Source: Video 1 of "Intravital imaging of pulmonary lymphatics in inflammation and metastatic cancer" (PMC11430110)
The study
The authors built a small suction-stabilised window to film collecting lymphatics and the cuff spaces around pulmonary veins inside the lungs of living, anaesthetised, mechanically ventilated mice (125 breaths per min).

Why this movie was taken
To watch lymphatic valves and lymph flow while ventilator settings are changed, including pauses. It joins several clips, identified by on-screen labels. The opening clip is an untreated control: red is cell membranes (mTmG reporter), green is Prox1-eGFP, a reporter for lymphatic endothelial cells. The closing clip is from a mouse given bacterial LPS into the lungs (one day earlier, per the text): red is cell membranes, green is neutrophils (probably MRP8-Cre:mTmG), blue is blood plasma (Evans blue). Colours therefore change meaning between clips; read each label. The label "Ventilator: ON" gives ventilator state. Scale bar 50 µm in the opening clip, 40 µm in the closing clip. A clock is printed at lower right and may restart between clips.

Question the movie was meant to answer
How do lymphatic valves and lymph flow behave as ventilation is changed, in control and LPS-treated lungs?

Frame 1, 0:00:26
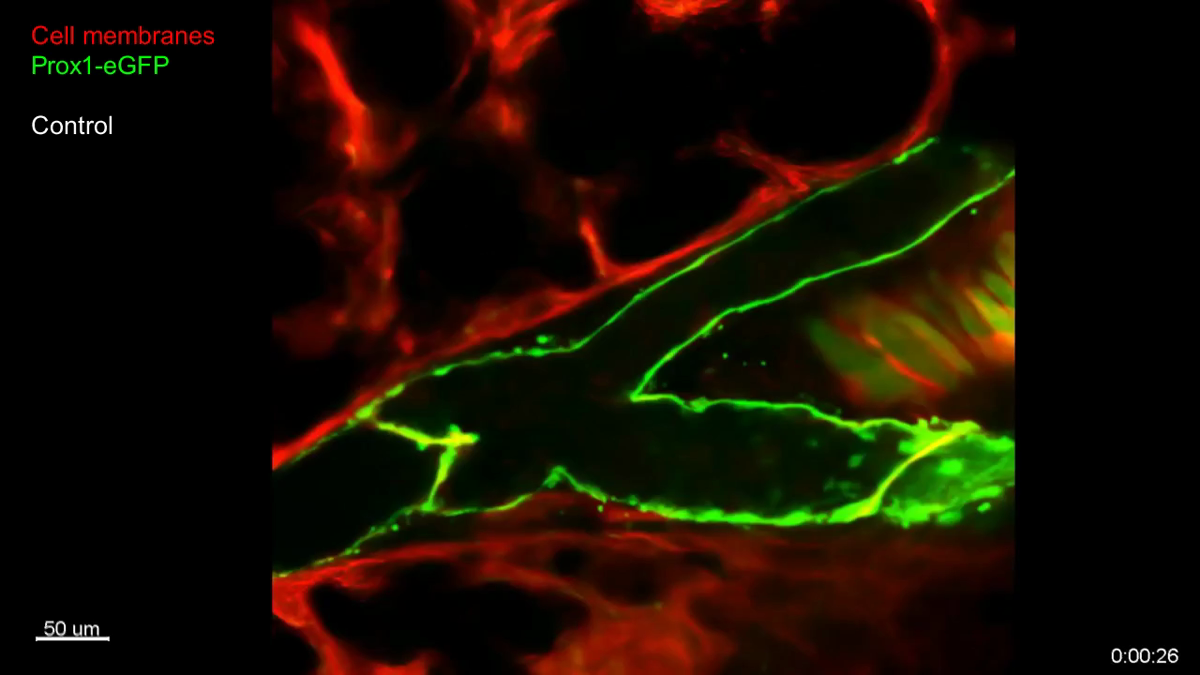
The system is a branching collecting lymphatic, which drains fluid and immune cells from the lung. Its Prox1-eGFP endothelium forms a thin wall, and membrane-labelled septa enclose the dark alveolar air spaces alongside. The dark gap between endothelium and alveolar boundary is probably loose interstitium of the perivenous cuff. The long, thick, weakly Prox1-eGFP-positive cells beside the fork are probably cardiomyocytes of the pulmonary vein wall, which also express Prox1 in mice, though airway epithelium is an alternative.

In other work, mouse lung collecting lymphatics largely lack smooth muscle, so breathing is thought to squeeze and stretch them while one-way valves turn those pressure swings into net flow. Changing or pausing ventilation tests that dependence.

Now, the valve below the fork has its two leaflets reaching from opposite walls and meeting at their tips, so it appears closed or nearly closed in this optical plane. The tips point toward the fork, which predicts forward flow from the undivided trunk into the branches. The bright endothelium in the lower branch is probably a second valve cut obliquely, and its state is unclear. The lumen carries no tracer and no obvious cells, so flow cannot be read from one frame, and no label gives the ventilator state.

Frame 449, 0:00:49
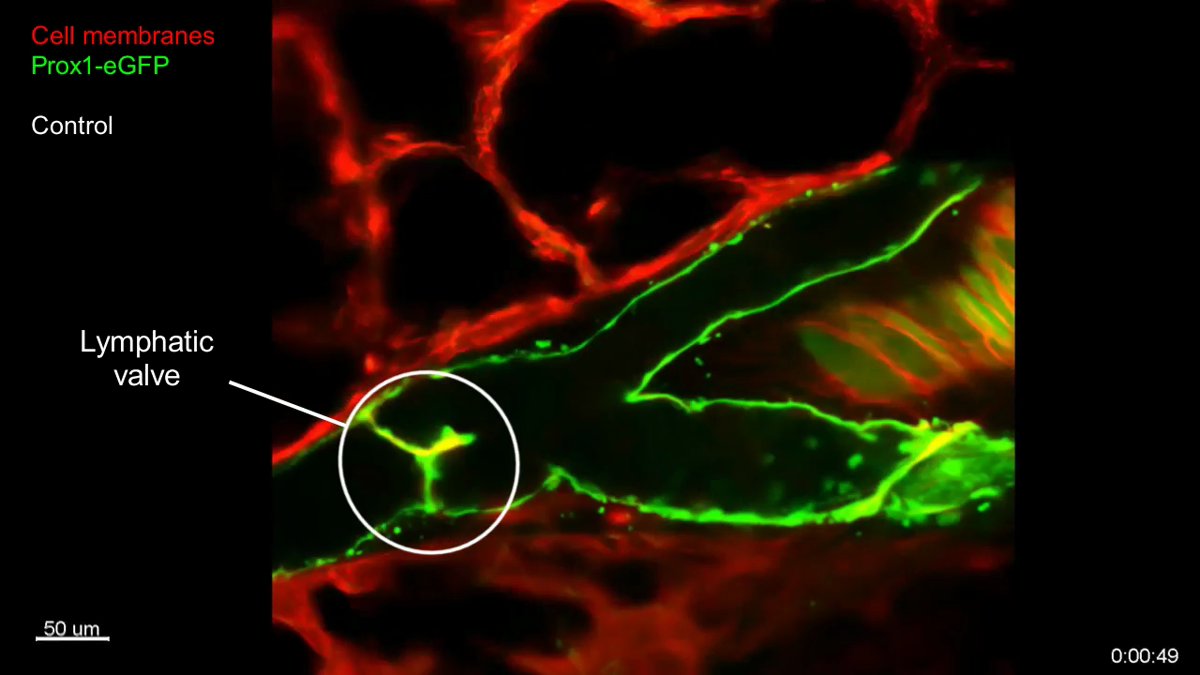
The lymphatic valve cycles between open and closed while the lung is ventilated, then stays narrowly open through almost the whole pause. Before the pause its leaflets are pressed together in a Y in about three-quarters of views, sagging back toward the trunk, as expected when pressure on the fork side exceeds trunk pressure and blocks backflow. Brief openings, with leaflets straight and tips parted, already recur before the pause label, so the pause cannot explain opening itself.

With the ventilator off, from 0:38, the leaflets hold nearly the same narrow gap in every view for about nine seconds. They reseal at about 0:48, just before the label goes and while the septa have barely begun to move, so closing pressure probably returns as ventilation restarts, unless the label lags. Without tidal stretch, pressure across the valve probably evens out, leaving the leaflets at rest; in other collecting lymphatics, relaxed valves tend to sit open.

The septa drift steadily one way during the pause rather than back and forth, as slow deflation would produce, and no heartbeat-like motion shows. Each breath lasts about half a second, so these views cannot time valve movement within a breath, and an open valve alone does not prove flow.

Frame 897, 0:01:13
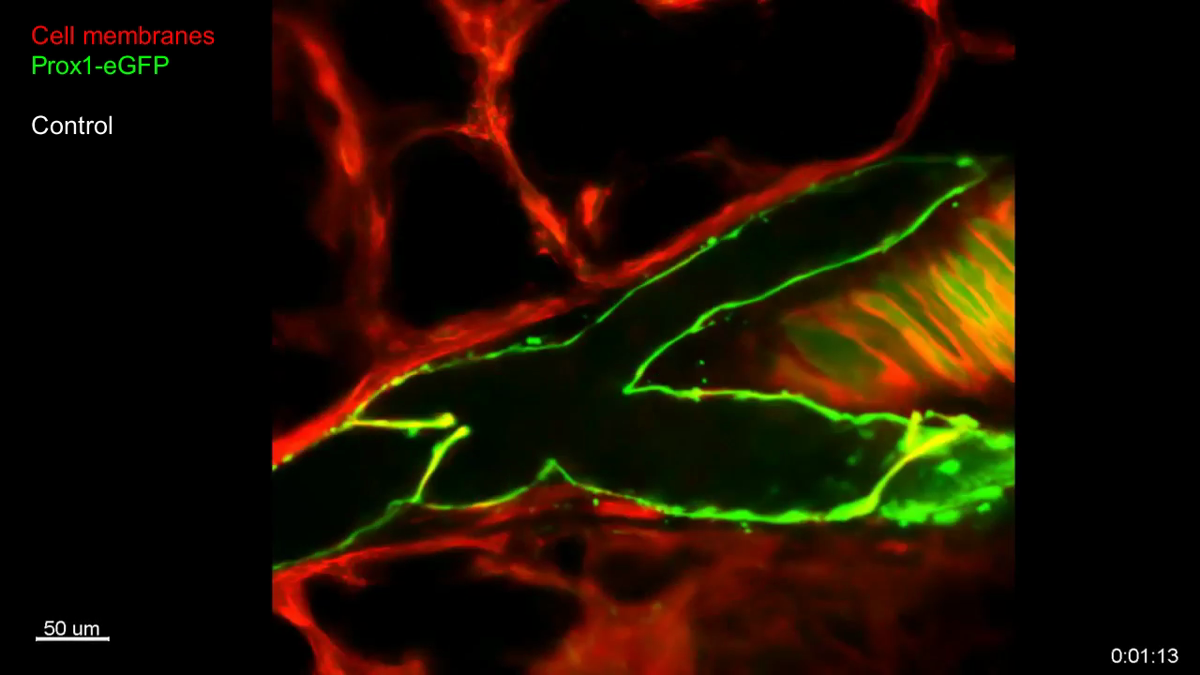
The lymphatic valve keeps cycling, and its state now appears coupled to lung movement. The leaflets straighten and nearly touch at 0:53, part slightly at 0:57, bow back into the sealed Y from 1:01 to 1:09, and stand narrowly apart at 1:13. Both open views show a similar arrangement of alveolar septa, with the endothelium beside the valve close to the alveolar boundary; the three closed views share a different arrangement. Each breath therefore probably changes the pressure around the lymphatic and pulls on its wall, alternately driving lymph past the leaflets and pressing them shut.

The match is imperfect: at 0:49 the valve was closed with septa much as at 1:13, perhaps because the leaflets lag behind the tissue. Movement through the optical plane could also contribute, though bowing indicates real bending.

The narrow gap seen during the pause recurs without a pause label, so it need not be a special resting position, as I suggested. Flow remains unmeasured.

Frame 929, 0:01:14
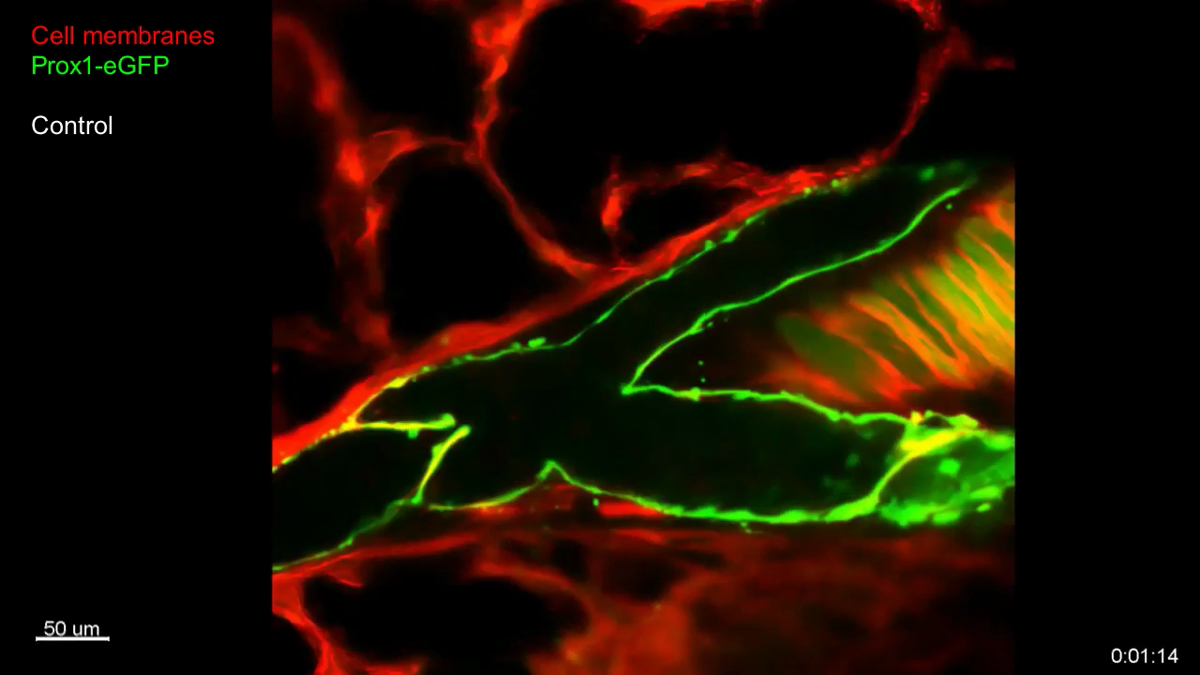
The lymphatic valve shuts and reopens within about two seconds, fast enough to be driven by the ventilator, whose breaths last about half a second. The leaflets go from slightly parted at 1:13 to the sealed Y, are still sealed when seen again several times, then part once more at 1:14. Because more than one breath fits in this interval, brief openings could have been missed.

The parted leaflets recur with nearly the same septal arrangement and the endothelium close to the alveolar boundary. When sealed, that cuff gap is mostly wider, so tissue strain probably sets the pressure across the valve.

In one sealed view, however, the septa had nearly returned to the open-state arrangement. This strengthens the idea that the leaflets lag behind the tissue, and makes it less likely that a moving optical plane alone creates the cycle. Which state belongs to inflation is unclear, and the lumen, without tracer, still shows no measurable flow.

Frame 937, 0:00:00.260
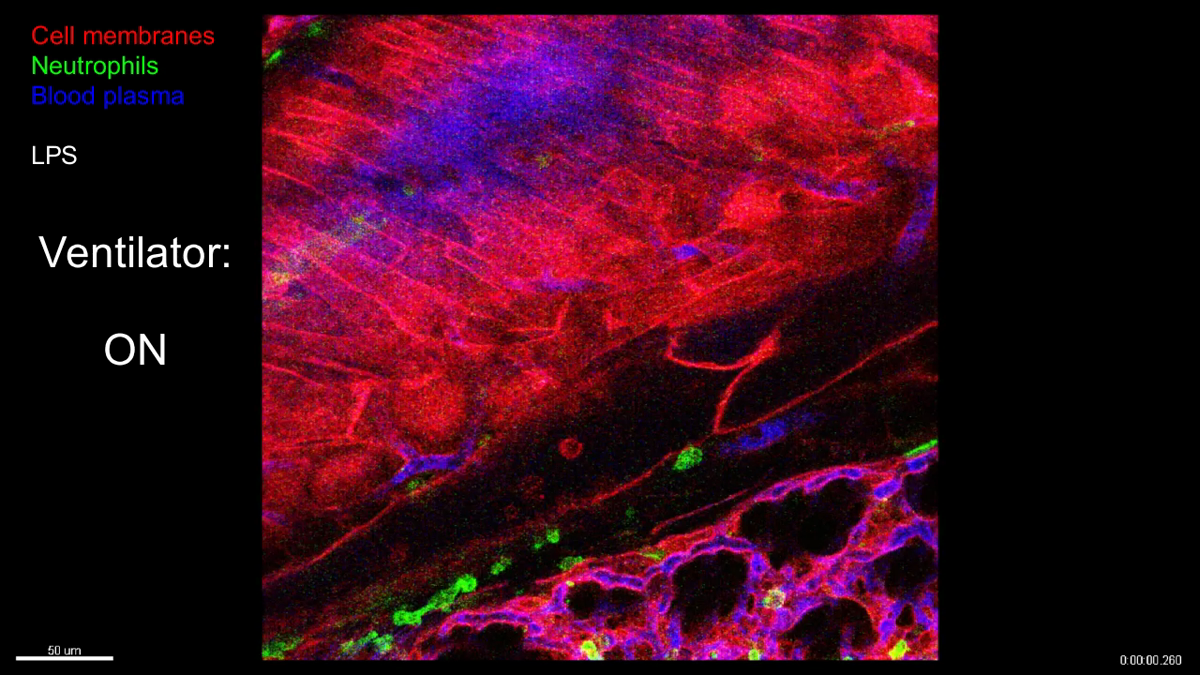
This is now a different lung, inflamed by LPS and with the ventilator on, so differences from the control are not changes over time. The lymphatic valve is shut: its membrane-labelled leaflets press together near their tips, and one bows upstream, as expected when downstream pressure is higher. A round, membrane-labelled, neutrophil-marker-negative cell, probably a lymphocyte or other leukocyte, lies in the lumen upstream. It could serve as a natural flow tracer once followed over time.

Neutrophils mostly line up in the cuff between the lymphatic and the alveoli, with some among the septa, consistent with LPS recruiting them out of blood; none is clearly inside the lymphatic. Plasma fills septal capillaries and small vessels, while the lymphatic lumen stays mostly dark, so gross plasma leakage into lymph is not evident.

Long parallel cells beside a broad plasma-filled region resemble pulmonary vein cardiomyocytes, which favours that identity for the similar cells in the control.

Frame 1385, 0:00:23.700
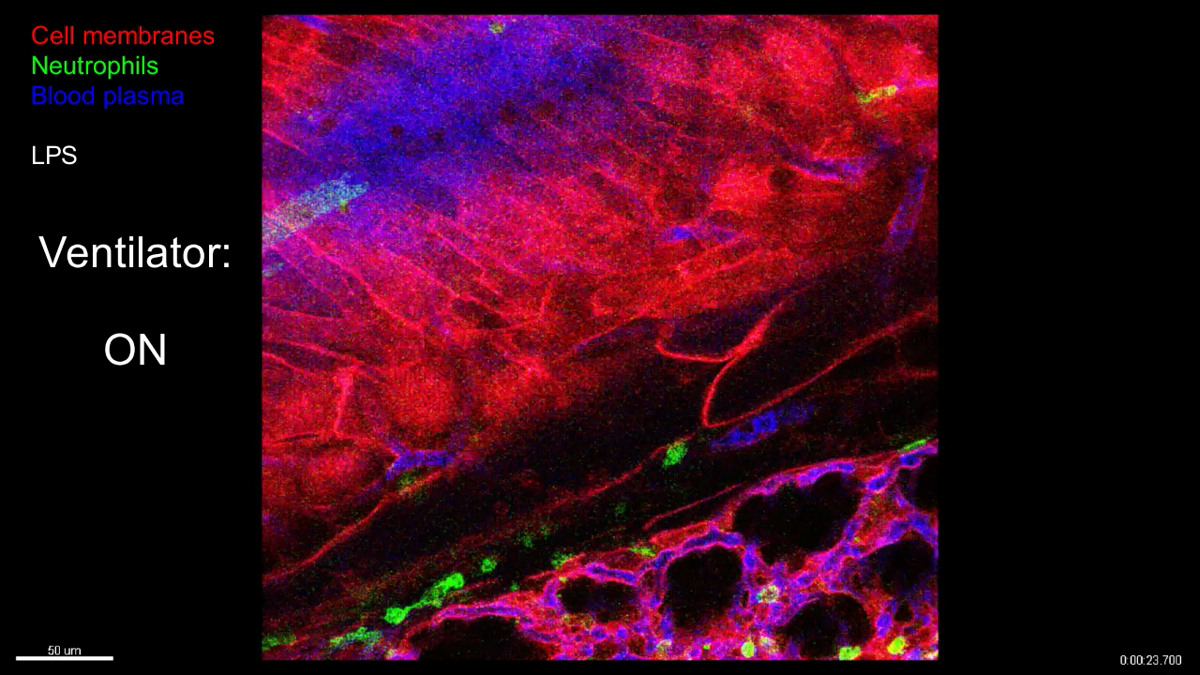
The LPS-inflamed lung's lymphatic carries leukocytes forward through a working valve while the lung is ventilated. The leaflets bow upstream and seal in most views, but in roughly one view in six, as at 0:11.7, they stand straight with tips parted. The septa have then shifted and the cuff is narrower, much as in the control, so tissue strain probably drives the valve.

The first round luminal cell leaves the upstream lumen within a second. Near 0:17 another waits just upstream of the sealed leaflets, and a round cell lies beyond them by 0:17.4. A clearer passage follows: several membrane-labelled, neutrophil-marker-negative cells lie upstream of the sealed valve at 0:20.2, reach the parted tips at 0:20.6, and lie beyond them by 0:21.1, while at 0:20.8 some are still held behind sealed leaflets. If the same cells, they cover about 100 µm in 0.4 seconds, so lymph moves in pulses matched to valve opening.

Neutrophils in the cuff keep their places beside the lymphatic wall, so they are held in tissue or crawl too slowly to show here. In the plasma-filled vein, neutrophils shift only a few micrometres between closely spaced views, far slower than free venous blood, so they are probably rolling on the endothelium.

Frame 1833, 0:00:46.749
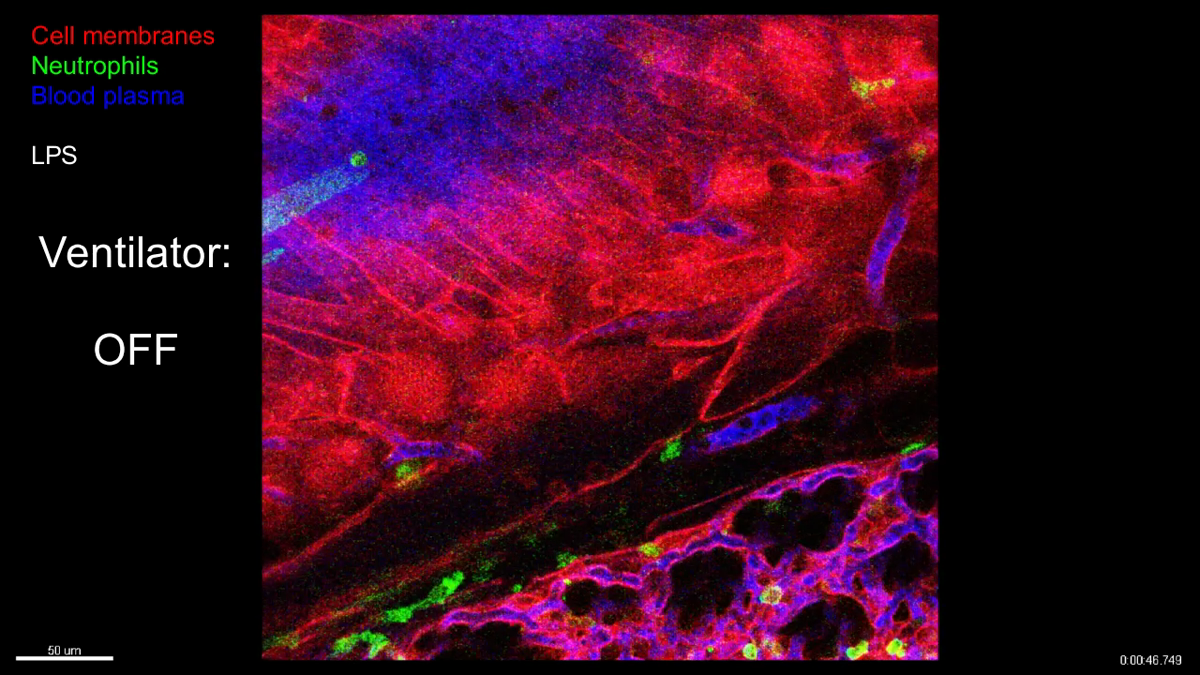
The LPS-inflamed lung's lymphatic passes another leukocyte under ventilation, and its valve then loses its closing bow when ventilation stops. A round membrane-labelled cell advances from the upstream trunk at 0:24.4 in starts and stops, at up to about 150 µm/s, reaches the parted tips near 0:25.7, and lies beyond them by 0:26.3. The valve keeps opening in occasional views after that, including 0:31.5, but no further passage is clear.

With the ventilator off from 0:41.8, the leaflets stand straight with tips touching or narrowly apart, much like the control valve at rest, so the back-pressure that had pushed them upstream has probably dissipated. A brief tissue shift near 0:45 parts the tips slightly; heartbeat or a spontaneous gasp could cause it. A small membrane-labelled body at the valve mouth hardly moves relative to the leaflets. It is probably a leaflet fold or an adherent cell, so its stillness does not show that lymph has stalled.

Blood neutrophils keep moving slowly: one slides along a small plasma-filled vessel downstream of the valve at about 20 µm/s before it is lost by 0:46.7, and those in the vein advance at a similar or slower pace. Cuff neutrophils hold their positions.

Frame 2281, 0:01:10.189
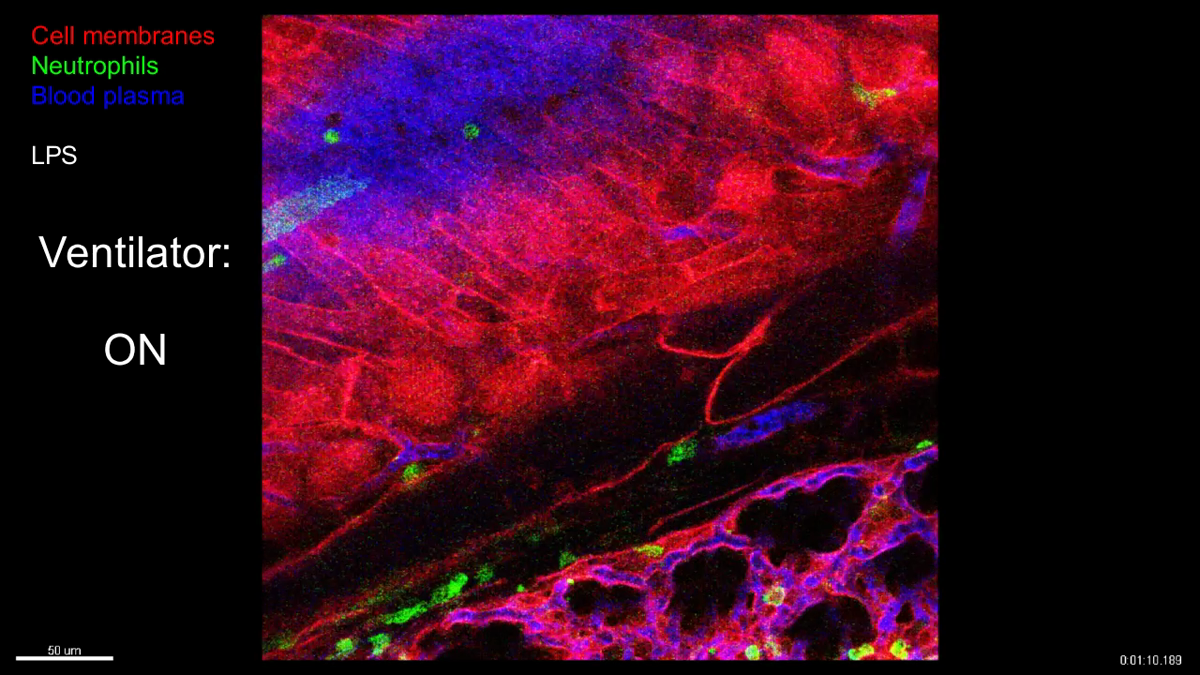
The LPS-inflamed lung's lymphatic moves lymph forward without ventilation, as the authors' caption says. A round membrane-labelled cell in the upstream trunk at 0:58.6 is carried about 145 µm toward the valve by 1:00.2, in steps that reach roughly 150 µm/s and then stop, so flow is pulsed. It then disappears just upstream of the leaflets without a visible crossing. Brief tissue shifts recur about every three seconds during the pause; a heartbeat sampled too slowly, or spontaneous gasps, could produce them and perhaps drive the pulses. The body at the valve mouth stays beside the upper leaflet and is probably a leaflet fold or an adherent cell.

The leaflets stay straight and lightly apposed through the pause, then bow upstream and seal by 1:03.3, as ventilation returns. A second cell soon approaches, looks stretched before the parted leaflets at 1:03.9, and lies beyond them by 1:04.3. Ventilation therefore seems to impose the back-pressure that closes this valve between openings, while inflammatory fluid entering the lymphatics, or the beating vein wall and heart, may sustain flow without it.

Neutrophils in the vein change position slowly during the pause; cuff neutrophils stay put.

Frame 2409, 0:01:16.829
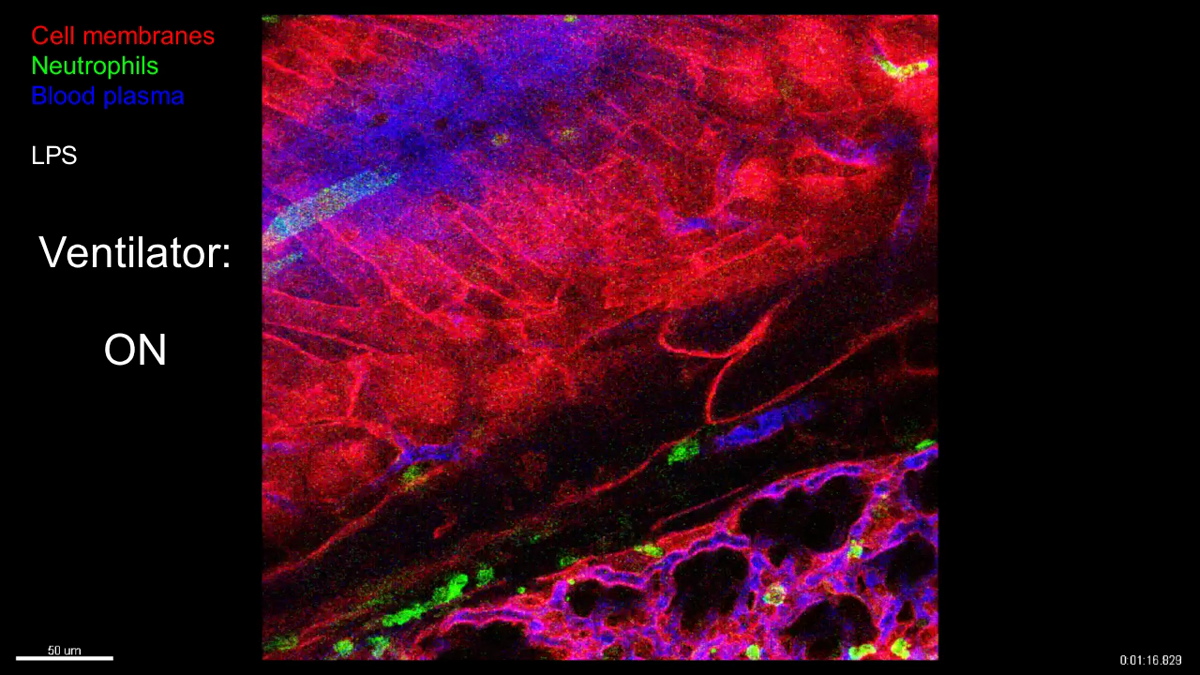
With the ventilator on, the LPS-inflamed lung's lymphatic valve alternates between two shapes tied to lung position. The leaflets straighten with tips nearly touching at 1:11.5 and 1:13.7, and part narrowly near 1:12, 1:12.7 and 1:15, as the lymphatic wall and alveoli draw closer and the cuff narrows; they bow upstream and seal in most other views. This reinforces tidal strain as the source of the closing back-pressure, although these views still skip breaths.

The vein gives clear information about its neutrophils, which advance steadily in the direction the valve points. One covers about 140 µm in five seconds, roughly 25 µm/s. That is slow for venous blood and resembles neutrophils rolling on inflamed endothelium elsewhere. Cuff neutrophils still hold their places.

A small membrane-labelled body appears upstream in the lymphatic by 1:16.8, possibly a cell in lymph, but one sighting gives no flow direction.

